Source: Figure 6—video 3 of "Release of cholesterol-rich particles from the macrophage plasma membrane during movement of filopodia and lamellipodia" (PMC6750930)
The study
The authors work with cultured mouse macrophages, which were already known to release particles of about 30 nm from the plasma membrane. They use live-cell microscopy, electron microscopy and other methods to ask how the release happens and what the particles contain.

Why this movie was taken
It is one of four movies of macrophages under different conditions (vehicle, a focal adhesion kinase inhibitor, acetylated LDL, or acetylated LDL plus the inhibitor). Here, mouse peritoneal macrophages on a glass-bottom dish were loaded with cholesterol using acetylated LDL (acLDL, 50 µg/ml) and given only the vehicle, DMSO. The label reads "AcLDL loaded". It is a single grey-scale panel, apparently transmitted light, with no fluorescent marker described; the methods give a 20× objective. Images were taken every 5 min over 30 h. No clock or scale bar is seen in the frames supplied; the file appears to repeat frames (about 367 distinct of 1103). Particles of about 30 nm are too small to resolve here.

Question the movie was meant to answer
How do cholesterol-loaded macrophages behave over time, in shape, cell edges and position?

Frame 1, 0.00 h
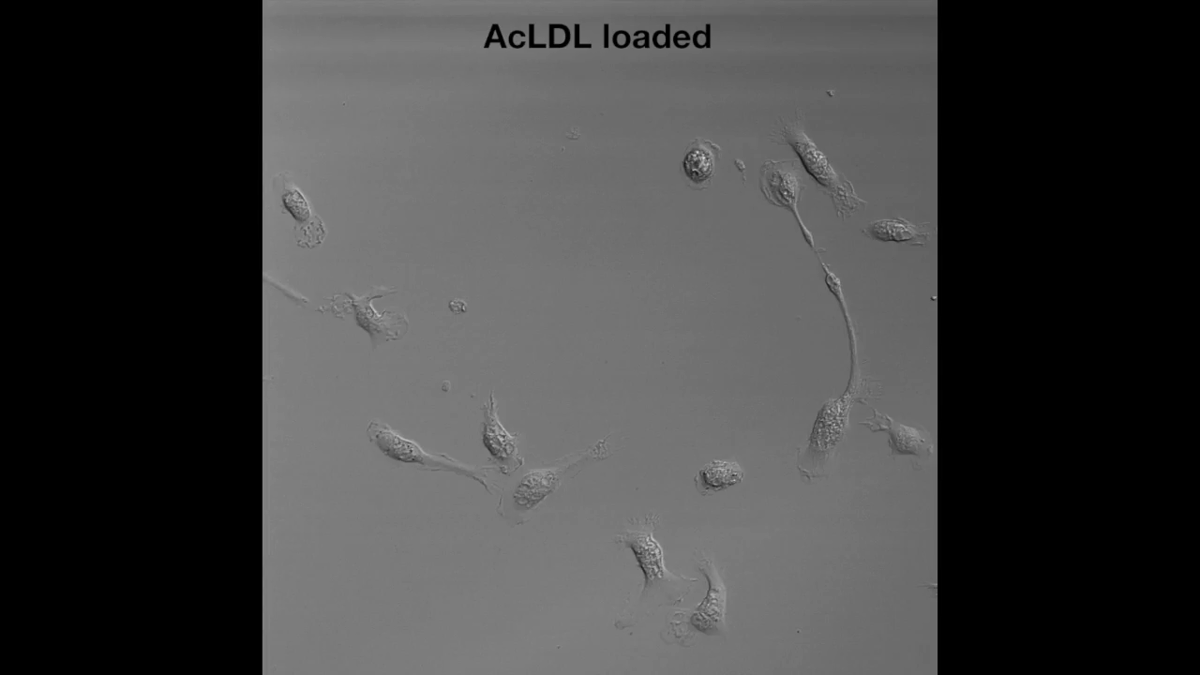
These are mouse peritoneal macrophages, adherent scavengers that crawl by pushing out actin-driven lamellipodia and filopodia, gripping the glass through integrin adhesions, then releasing those grips at the rear. Focal adhesion kinase helps adhesions turn over, which is why sister movies inhibit it; this dish received only vehicle. In macrophages generally, scavenger receptors take up acLDL, lysosomes free its cholesterol, and the surplus is re-esterified into lipid droplets or moved to the plasma membrane, from which it can leave the cell. The movie asks how such loaded cells move their edges and bodies over 30 h. The roughly 30 nm particles cannot be resolved here, but the edges and processes that may shed them can.

At the start the cells are sparse, attached and varied in shape. Many are polarised, with a thick body, thin ruffled or fringed lamellae and drawn-out processes; one very long, beaded strand links two cell bodies, and could be a stretched tail or an intercellular bridge. A few cells are compact, probably less spread. The bodies are packed with granules and vacuoles, consistent with lipid droplets and endolysosomes, though unlabelled optics cannot tell them apart. The elongated shapes suggest migration, but one frame cannot show which ends are advancing.

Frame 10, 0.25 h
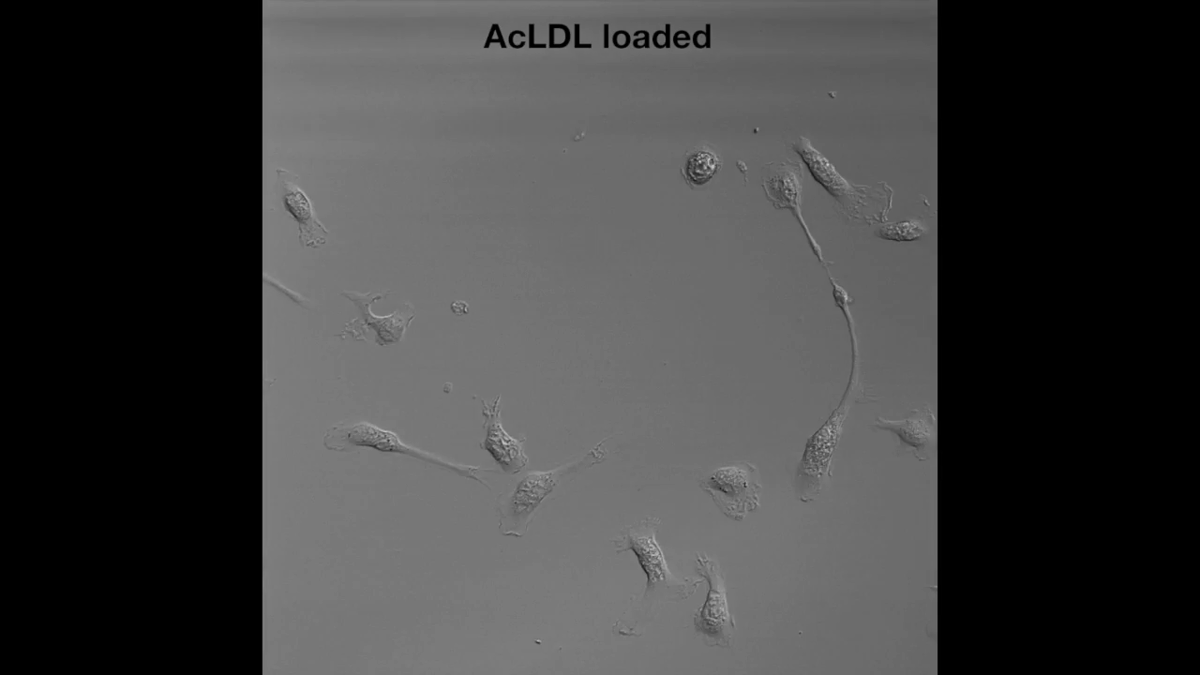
The loaded macrophages are actively motile, so their cholesterol load has not stopped them from remodelling their edges within minutes. The long-tailed cell on the left now shows its polarity: its body and a fresh thin lamella advance away from the tail, whose tip stays nearly fixed, so the tail lengthens. This fits actin polymerisation pushing the front while rear adhesions lag in releasing. The upper elongated cell spreads a broad, ruffled lamella toward its oval neighbour as the fringe at its opposite end draws in.

The compact cell below the centre spreads a ruffled skirt to one side, late and within about one imaging interval, so it was viable and only weakly spread. By contrast, the rounded, vacuole-rich cell stays compact.

The lower cell on the long strand creeps away from it, and the strand's swelling shifts the same way, probably pulled by traction. The strand still appears continuous, which does not settle whether it is a tail or a bridge.

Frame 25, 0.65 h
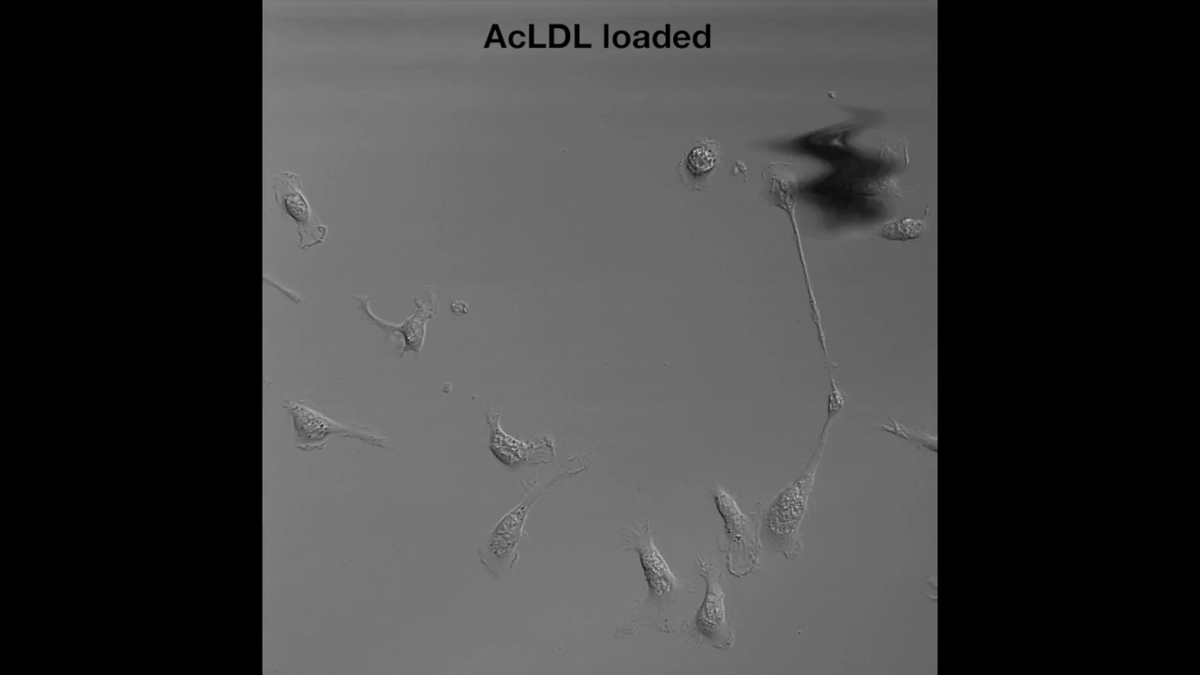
The macrophages now complete the rear half of the crawling cycle, and several turn by swapping one lamella for another. The long-tailed cell on the left, whose tail tip had been nearly fixed, releases it; the tip travels farther than the advancing body, so the tail shortens. Adhesion disassembly plus actomyosin contraction probably drives this.

On the long strand, the swelling moves steadily after the lower cell, faster than its body. The lower segment shortens and its bow straightens, while the upper segment lengthens and draws the upper, stationary cell's body into a cone. This suggests the swelling is the end of the lower cell's tail, joined by a fine thread to the upper cell's process and pulling it out. The thread still holds; cytoplasmic continuity is unproven.

The late-spreading compact cell shifts its skirt around its margin, then narrows into an elongated, polarised form beside its larger neighbour. The upper elongated cell withdrew its lamella from near the oval cell and turned alongside it before floating material hid it. The rounded, vacuole-rich cell stays put.

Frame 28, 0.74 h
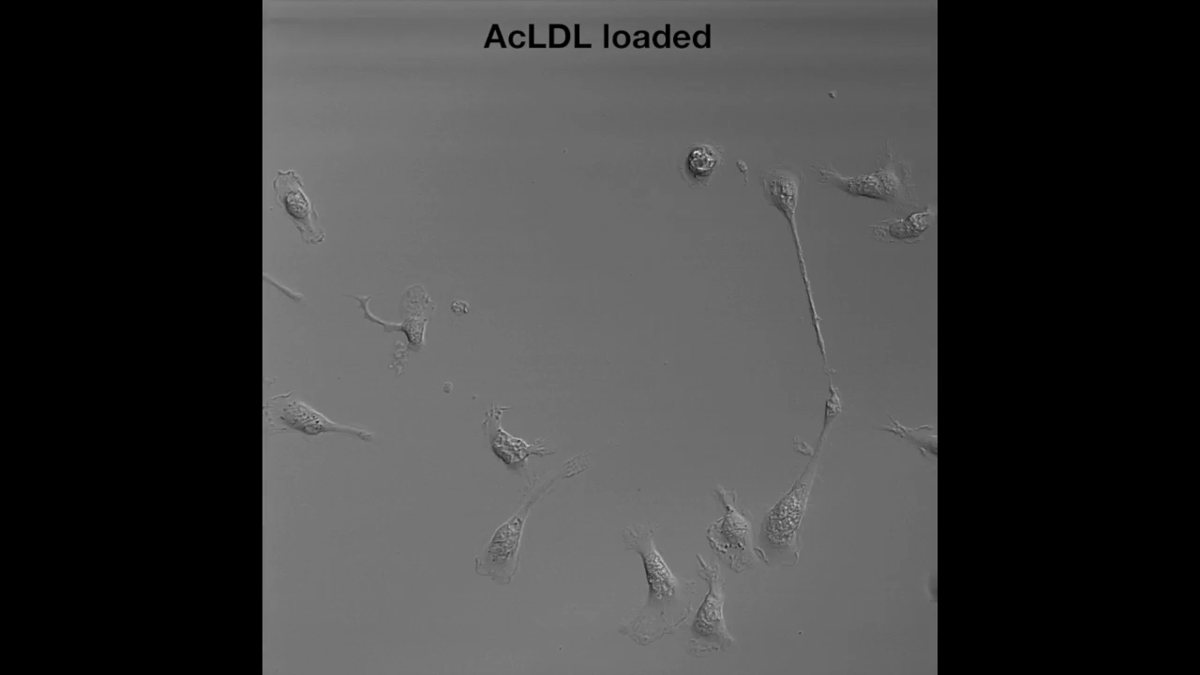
The macrophages redistribute their lamellae within about one imaging interval, which fits local actin assembly and collapse that shifts faster than the cell bodies move. The cell with two opposed arms, left of the lower centre, shows this well: one broad lamella shrinks to a thin, spiky process while the other end fans out. The lower-centre cell fills its ragged front into a continuous sheet, and the cell beside the strand's lower partner swaps an elongated front for a ruffled skirt.

The long-tailed cell keeps advancing, and its tail tip again outpaces its body, so rear retraction continues.

On the long strand, the swelling creeps slightly further toward the lower cell and the thread holds. A small ruffled patch now lies beside the lower segment, perhaps a side protrusion, though settled debris is possible.

With the floating material gone, the upper elongated cell is intact and spread, fringed at both ends, and its oval neighbour has pushed out a new ruffled lamella.

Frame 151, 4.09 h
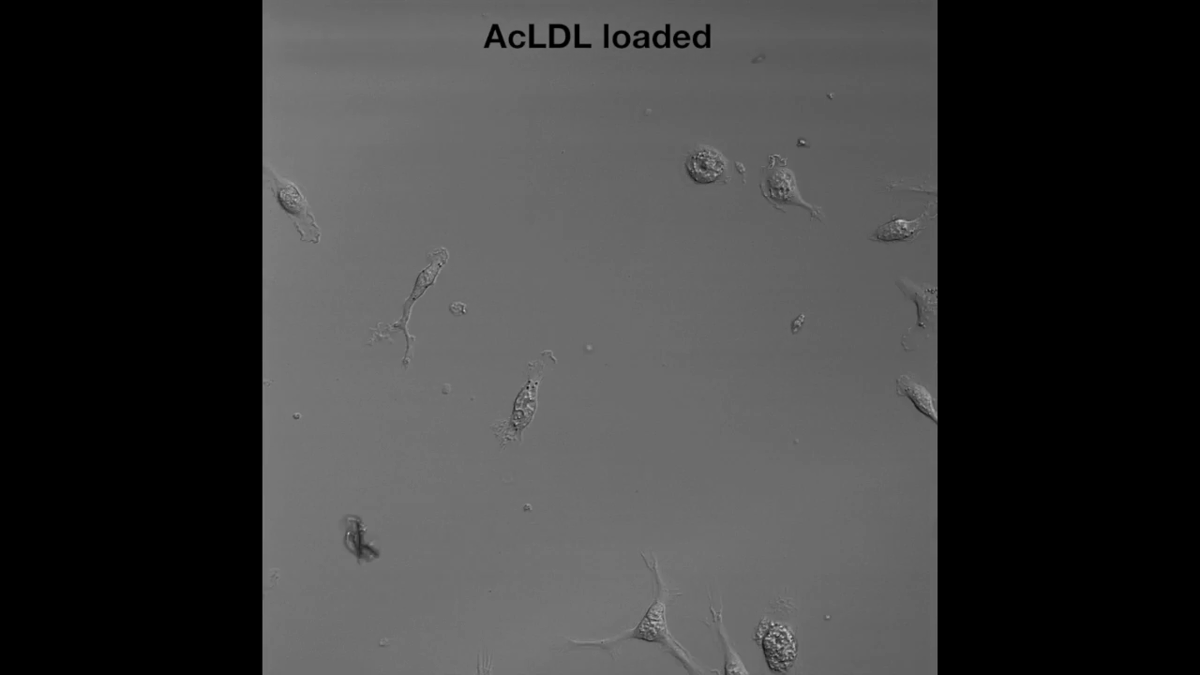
The strand parts within one imaging interval, between about 1.25 and 1.31 h, and each loaded macrophage takes back its own share. The upper cell's long process is left as a knobbed stump and the lower cell's tail is short, which supports two cells tethered by adhesion, though the break itself was not caught. So fast a recoil probably releases stored tension, with actomyosin contraction helping. A hair-fine spike remains on the upper cell, pointing along the old line, and from about 1.5 h a lumpy granular body, probably settled debris, lies on that line. The upper cell then spreads a new lamella, so the pull did no lasting visible harm.

Migration is strong but uneven. The long-tailed left cell and the upper elongated cell crawl out of view tail-last. The lower-centre cell stalls with three long arms, probably because opposing adhesions balance its traction. The forked cell on the left reverses, its body shifting into the upper arm after 2.4 h, while the spiky cell below it becomes bipolar and creeps forward slowly.

The strand's lower partner compacts into a granular, rounded form between 3.5 and 4.1 h; whether this is a pause or distress is unclear. The vacuole-rich cell flattens and widens without travelling.

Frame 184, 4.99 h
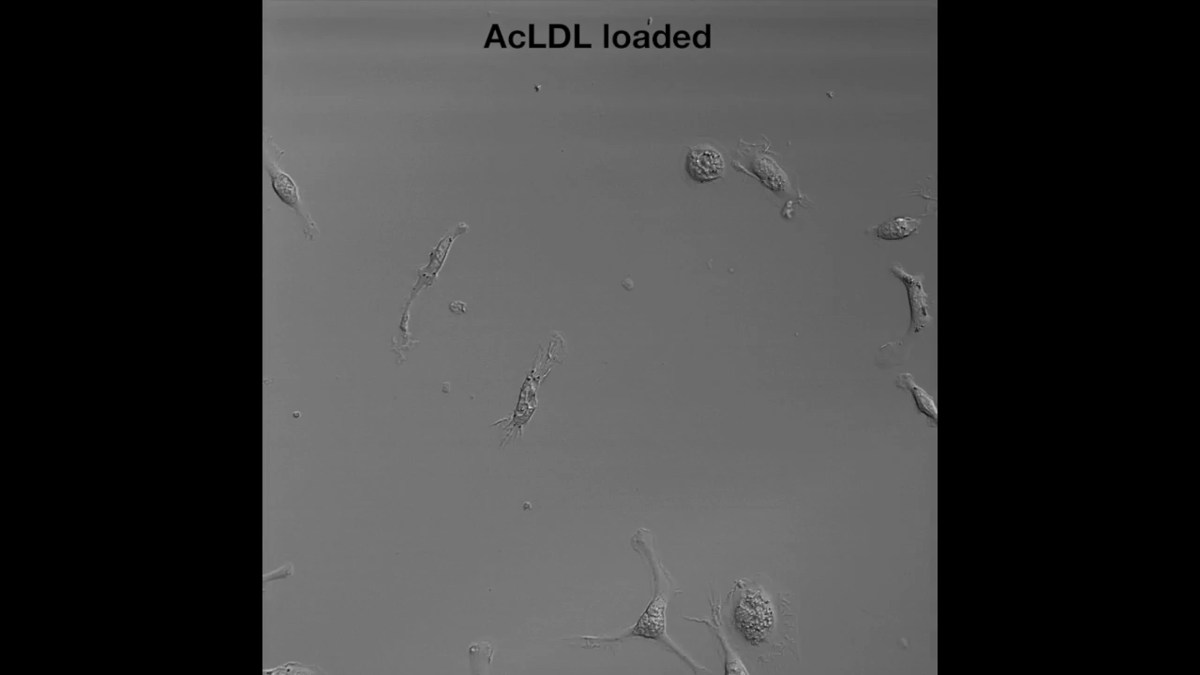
The loaded macrophages keep crawling while rebuilding their protrusions, and the rounded granular cell near the lower edge, apparently the strand's former lower partner, moves off and spreads a thin lamella. Its recovery favours a temporary loss of spreading over lasting distress. The granular cytoplasm stays gathered centrally as the thin margin spreads, much of it on the side facing away from its three-armed neighbour.

The upper-right cell, once the strand's upper partner, reels in the granular body that had lain on the strand's old line for about three hours. Between 4.68 and 4.74 h the body jumps more than a cell-body length toward it, a fine thread joining it to the cell's spiky processes, and by 4.99 h it lies against them. A retracting fibre, perhaps a remnant of the strand, would explain so abrupt a pull. The same cell swings toward its round, vacuole-rich neighbour, which stays put.

The forked cell on the left first draws its two lower prongs into one process by about 4.5 h. A ruffled lamella at that end then swings from side to side while the body creeps the opposite way, so the trailing end still protrudes and probably competes with the front. The three-armed cell broadens and lengthens one arm, but its body hardly moves, consistent with the other two still anchoring it.

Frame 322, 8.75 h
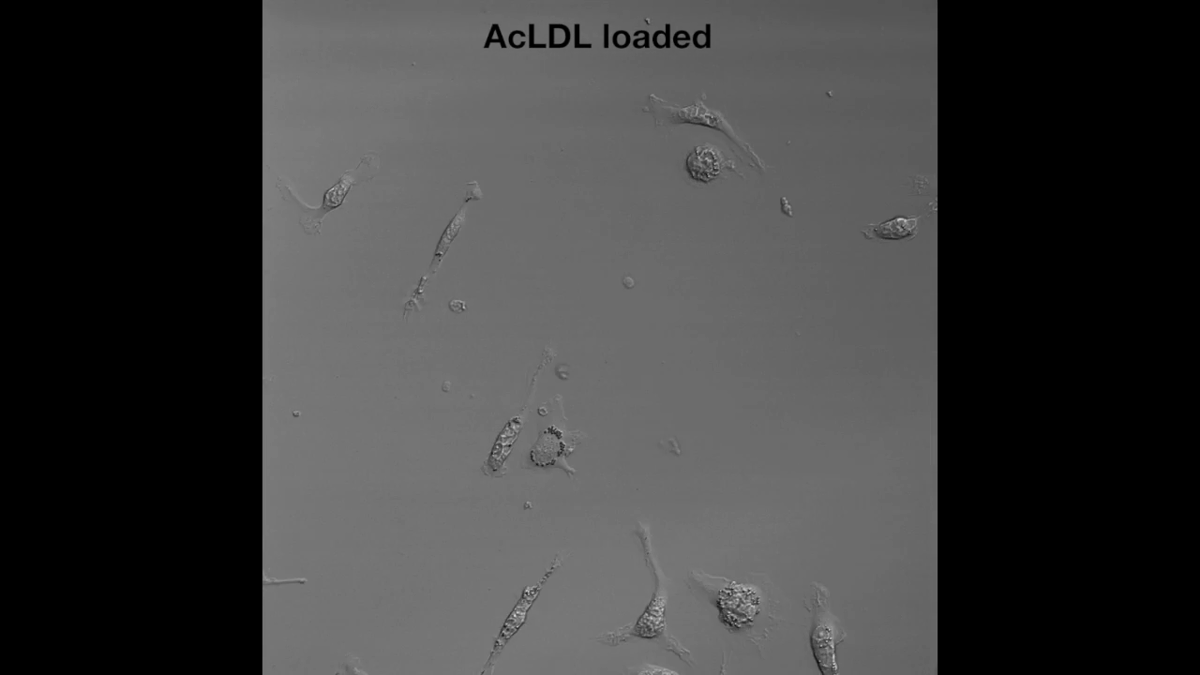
The cholesterol-loaded macrophages stay strongly migratory, and meetings between cells now coincide with changes in course. A cell that enters from the right crosses half the field by about 8 h. It leads with a thin lamella and carries dark granules, perhaps lipid droplets or endolysosomes, behind and around its body; many crowd into the tail neck. By 8.75 h its tail has retracted and it has slowed beside the spindle-shaped cell, with the granules ringing a smoother centre.

A cell crawling up from below brings its front to this traveller at 7.49 h, stalls, then backs away, its former front shrinking to a beaded process. This resembles contact inhibition of locomotion, though one encounter cannot prove it.

The spindle-shaped cell replaces its spikes with a lamella and advances, stretching a tail whose tip barely moves. The upper-right cell climbs past its stationary vacuole-rich neighbour; its tail tip draws away from the granular body it had reeled in, which stays where it was, so the body was not shed by this tail. The three-armed cell remodels its arms but remains anchored.

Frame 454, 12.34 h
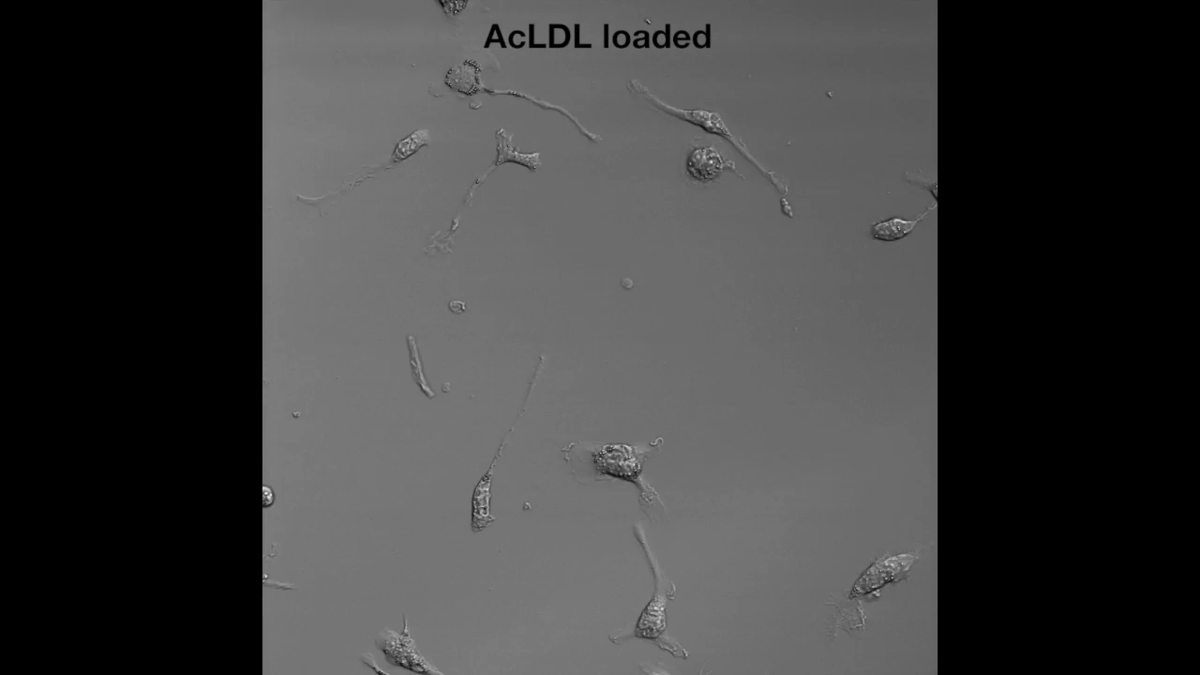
The granule-packed cell beside the three-armed one shows that extending a front and moving the body are separate steps. It first pushes a broad, smooth process past its neighbour's arm (8.75–10.5 h) while its body barely shifts. The body then flows into that process and clears the neighbour by 11.74 h, probably once the new adhesions bear load and actomyosin contraction frees the rear. By 12.34 h its tail has shortened and its front spreads sideways as it turns.

The dark-granule traveller resumes crawling, pauses as a rounded, spread disc around 11 h, then veers away with a long tail, so its earlier slowing was temporary. The spindle-shaped cell creeps on with its tail tip nearly fixed, thinning the tail.

At left, the two-armed cell becomes a tailed migrant, while its neighbour splits its front into two competing lobes. The upper-right cell extends its rear process to the granular fragment, but no uptake is seen.

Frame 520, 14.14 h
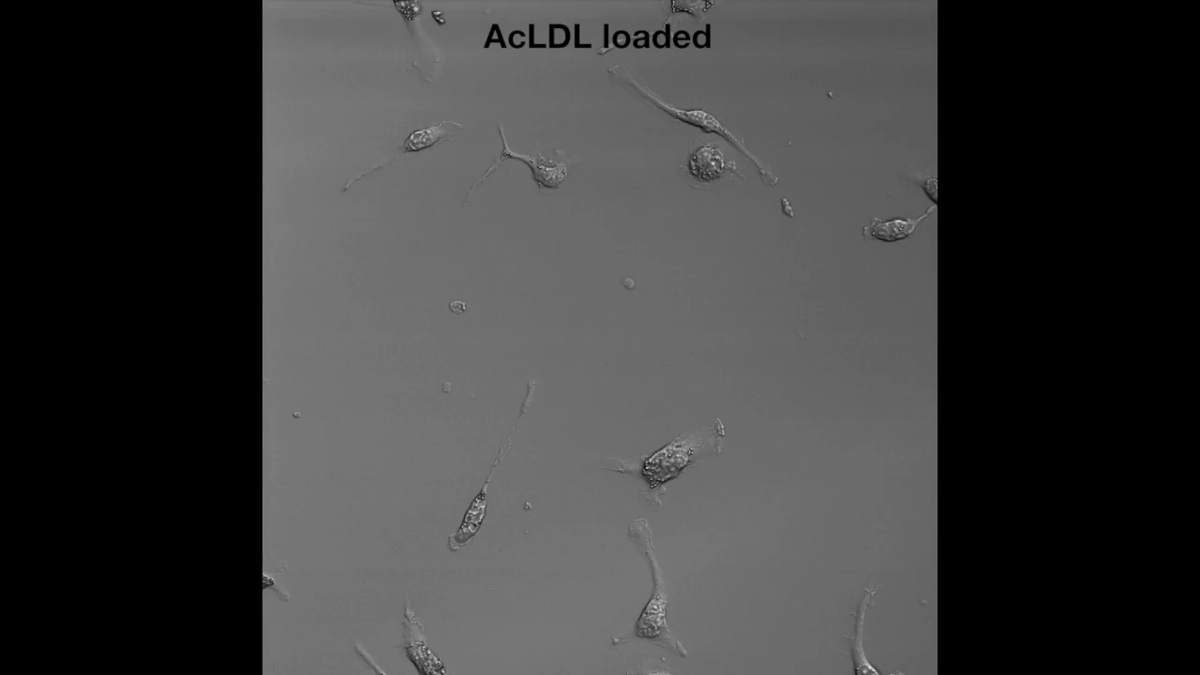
The granule-packed macrophage reverses polarity in about an hour, a cholesterol-loaded cell swapping front for rear. Its front comes against, or very near, its neighbour's trailing tail by about 13.0 h, while its own rear is still a thin tail; only by 13.24 h has that rear fanned into a lamella. By 13.54 h the old front has thinned into a tail. The body then stands almost still until about 14.05 h, drawn into a triangle by three competing processes, and by 14.14 h heads away behind a broad lamella. Contact came first, so it could have triggered the turn, but one encounter cannot exclude spontaneous competition between actin-assembling ends.

The left cell's competing lobes resolve: its body flows into one lobe, while the other and the tail thin into processes. Contraction probably drives cytoplasm toward the better-supported front.

The dark-granule traveller retracts its tail, compacts by 12.94 h, then moves off quickly on a new course, drawing out another tail. The spindle-shaped cell's tail tip finally slips forward. The upper-right cell withdraws from the granular fragment, leaving it uneaten, while the three-armed cell stays anchored.

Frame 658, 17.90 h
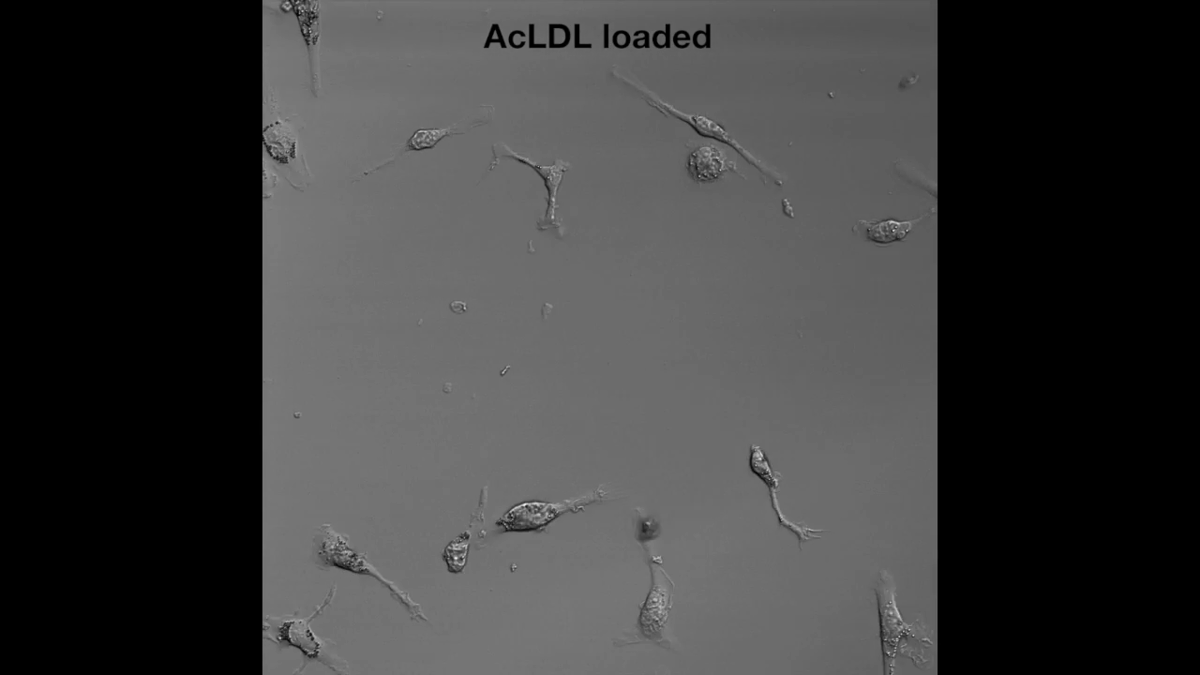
The granule-packed macrophage reverses polarity again, now with no neighbour visible near its front, so internal competition between its two ends can drive reversal without contact. It advances until 15.40 h, drawing out a tail, but by 16.02 h its body has moved back along that path. A lamella then leads from the former rear, and the old front becomes the tail. This weakens contact as a necessary trigger for its earlier turn.

A newcomer crawls in from the right, turns sharply after 16.65 h and stretches a branched tail, probably held by lingering adhesions. At lower left, a cell extends a long process, and its body flows into it between 17.28 and 17.90 h. The spindle-shaped cell retracts most of its tail while its body moves little.

A dark-granule cell approaches the upper-left tailed cell at 14.77 h, rounds up beside it, then turns away and is only partly in view by 17.90 h; contact avoidance is possible. The forked cell beside that tailed one grows a new arm but barely travels, while the three-armed and vacuole-rich cells stay put.

